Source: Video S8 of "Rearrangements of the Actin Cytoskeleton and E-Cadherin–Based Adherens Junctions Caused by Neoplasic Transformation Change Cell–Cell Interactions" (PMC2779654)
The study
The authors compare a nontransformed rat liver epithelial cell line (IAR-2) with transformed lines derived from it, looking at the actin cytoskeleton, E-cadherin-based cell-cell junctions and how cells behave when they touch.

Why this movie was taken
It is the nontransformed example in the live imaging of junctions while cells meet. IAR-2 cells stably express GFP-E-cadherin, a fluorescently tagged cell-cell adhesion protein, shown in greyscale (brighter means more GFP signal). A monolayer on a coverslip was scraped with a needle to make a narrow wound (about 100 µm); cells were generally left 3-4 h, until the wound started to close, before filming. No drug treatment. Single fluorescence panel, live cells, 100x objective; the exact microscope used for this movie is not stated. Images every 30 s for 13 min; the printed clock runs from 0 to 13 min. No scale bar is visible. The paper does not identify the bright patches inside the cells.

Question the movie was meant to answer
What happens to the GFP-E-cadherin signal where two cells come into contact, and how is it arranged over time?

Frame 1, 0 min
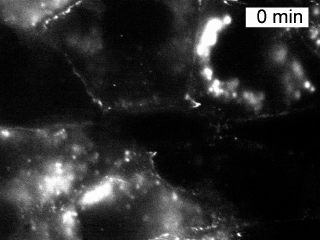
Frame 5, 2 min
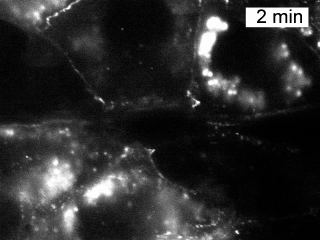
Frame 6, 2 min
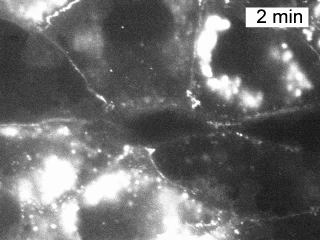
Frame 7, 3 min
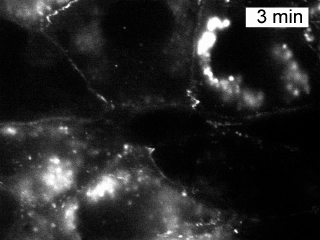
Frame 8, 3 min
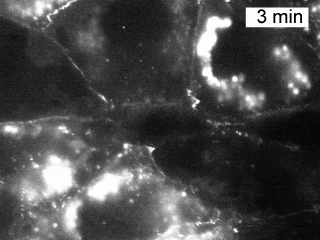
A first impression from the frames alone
Two separate rows of E-cadherin puncta converge and become one tangential line. Frames: two loose rows flank a narrow grey zone early on. The lower row swings parallel to the upper streak by about 5 min and can no longer be told apart from it by about 8 min, while the line lengthens. A first contact made by simple punctum addition would be expected to start as one row. Inference: each row could mark one edge of overlapping lamellae, with the overlap retracting until both cadherin sets share one boundary. Part of the junction would then be built by relocating surface clusters rather than by local nucleation alone. The notes describe the merger, but the two-row geometry is not explained by the background.

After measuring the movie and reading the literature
A second row of cadherin dots closes in
At one new contact between two healthy liver cells, a second row of E-cadherin dots drifts towards the forming adhesion line; of six dots examined, one clearly ends in the line, one probably does, three fade first and one is unclear.

The decisive tests, telling which cell each dot belongs to and whether cadherin from fading dots reaches the line, cannot be run on this single-colour, single-plane movie. What follows describes one contact.

When two IAR-2 cells first touch here, E-cadherin does appear in two rows, about 2.8 um apart in frame 1. The gap closes steadily, and a single line is left by frames 17-19 along the whole stretch. Drift cannot close a gap between two rows. How far the lower row moves relative to its own cell is unknown, because that cell's body was not tracked; other parts of the field shift by 1 to 8 pixels.

'Converge' is right; 'become one line' is only partly so. The upper row is nearly continuous by frames 4-7 and has pushed a thin tip rightward by frame 10, before any lower dot arrives. Of six lower-row dots, one clearly enters the line, a second probably stays beside it, three fade about 1.3 um or more short, and one is ambiguous. The entering dot is securely followed from about frame 10 only. An earlier claim that two dots fuse was a tracking error and is withdrawn. One measurement cuts the other way: the line brightens while the left-hand dots fade, so transfer in pieces too small to see remains possible.

Figure 6A pairs this contact with DIC. By eye, the right part of the lower row lies along the lower cell's margin beside open wound, so there it is a free margin and not an overlap edge. A faint third row sits on the upper side. The account I favour, at about 55%, is that lamellipodia meet at the upper row, the junction extends sideways, and the margins close in. The authors' proposal that arcs of marginal actin drive lateral expansion is compatible. On the left a thin overlap is still possible.

The paper describes only the line and its expansion, although its 1'15 panel prints both rows. Two cadherin lines merging is known in endothelium (the nearest paper opened), as is gathering of plaques during retraction. The geometry did not repeat: the second contact in this movie and the transformed cells' contact both start as one row. No second nontransformed movie could test it.

Figure times fit 15 s per frame, while the clock and legend say 30 s, so no rate should be quoted. What is left as new is small: mixed fates of dots at one contact.

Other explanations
1. First reader's model (two edges of overlapping lamellae; retraction merges both sets), about 23%. FOR: 2-3 um gap, bridged zone in DIC, small overlap measured in IAR-2 (18 um2 at 15 min, n=12), possible transfer of signal to the line. AGAINST: right half borders open wound; 3 of 6 dots fade short of the line (its own refuter); line exists first; three rows.
2. Lower-row dots are vesicles or dorsal/ventral clusters carried with the cell, G's entry coincidental or only a projection, about 18%. FOR: DIC beads on the same margin; fading; cell motion not separately measured; no z. AGAINST: G stays at the line from f17 to f28.
3. Drift, focus or gain artefact, about 4%. AGAINST: the gap between rows closes regardless of drift; line stays sharp; loss persists in bright f16.

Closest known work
Nearest: PMC6119192 (opened). Endothelium in zebrafish: a distal junction forms ahead of a junction-based lamellipodium and the proximal one is pulled forward and merges. Same: two lines become one by movement. Differs: existing junction, VE-cadherin/ZO1, in vivo.
PMC7815704 (opened): review; VE-cadherin plaques form in overlaps and cluster as the lamellipodium retracts. Nearest to the reader's mechanism; endothelial.
PMC2779654 (source, opened): same contact; line and expansion described, second row only printed.
PMC6756789 (opened, passages): MDCK junction biogenesis, clustering between facing lamellipodia; no two-row merger seen.
PMC7140442 (opened, passages): IAR-20, overlaps and punctate AJs after EGF; roughly the reverse.
Left as new: only the mixed fate of a second row at one first epithelial contact. Searches covered the open part of PMC; classic MDCK puncta and cadherin-flow papers are known from memory and were not found there, so priority is untested.

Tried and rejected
Global drift or gain as sole cause. Wholesale merger of the lower row: 3 of 6 dots fade visibly short. Fusion of dots G and H: withdrawn, the tracker jumped. 'Half of the travel is shared with the lower cell': withdrawn, that cell's body was not measured. Overlap edge on the right: borders open wound in DIC. Repeats: second S8 contact and S9 show single rows; S6 too coarse; S4 has no fluorescence.

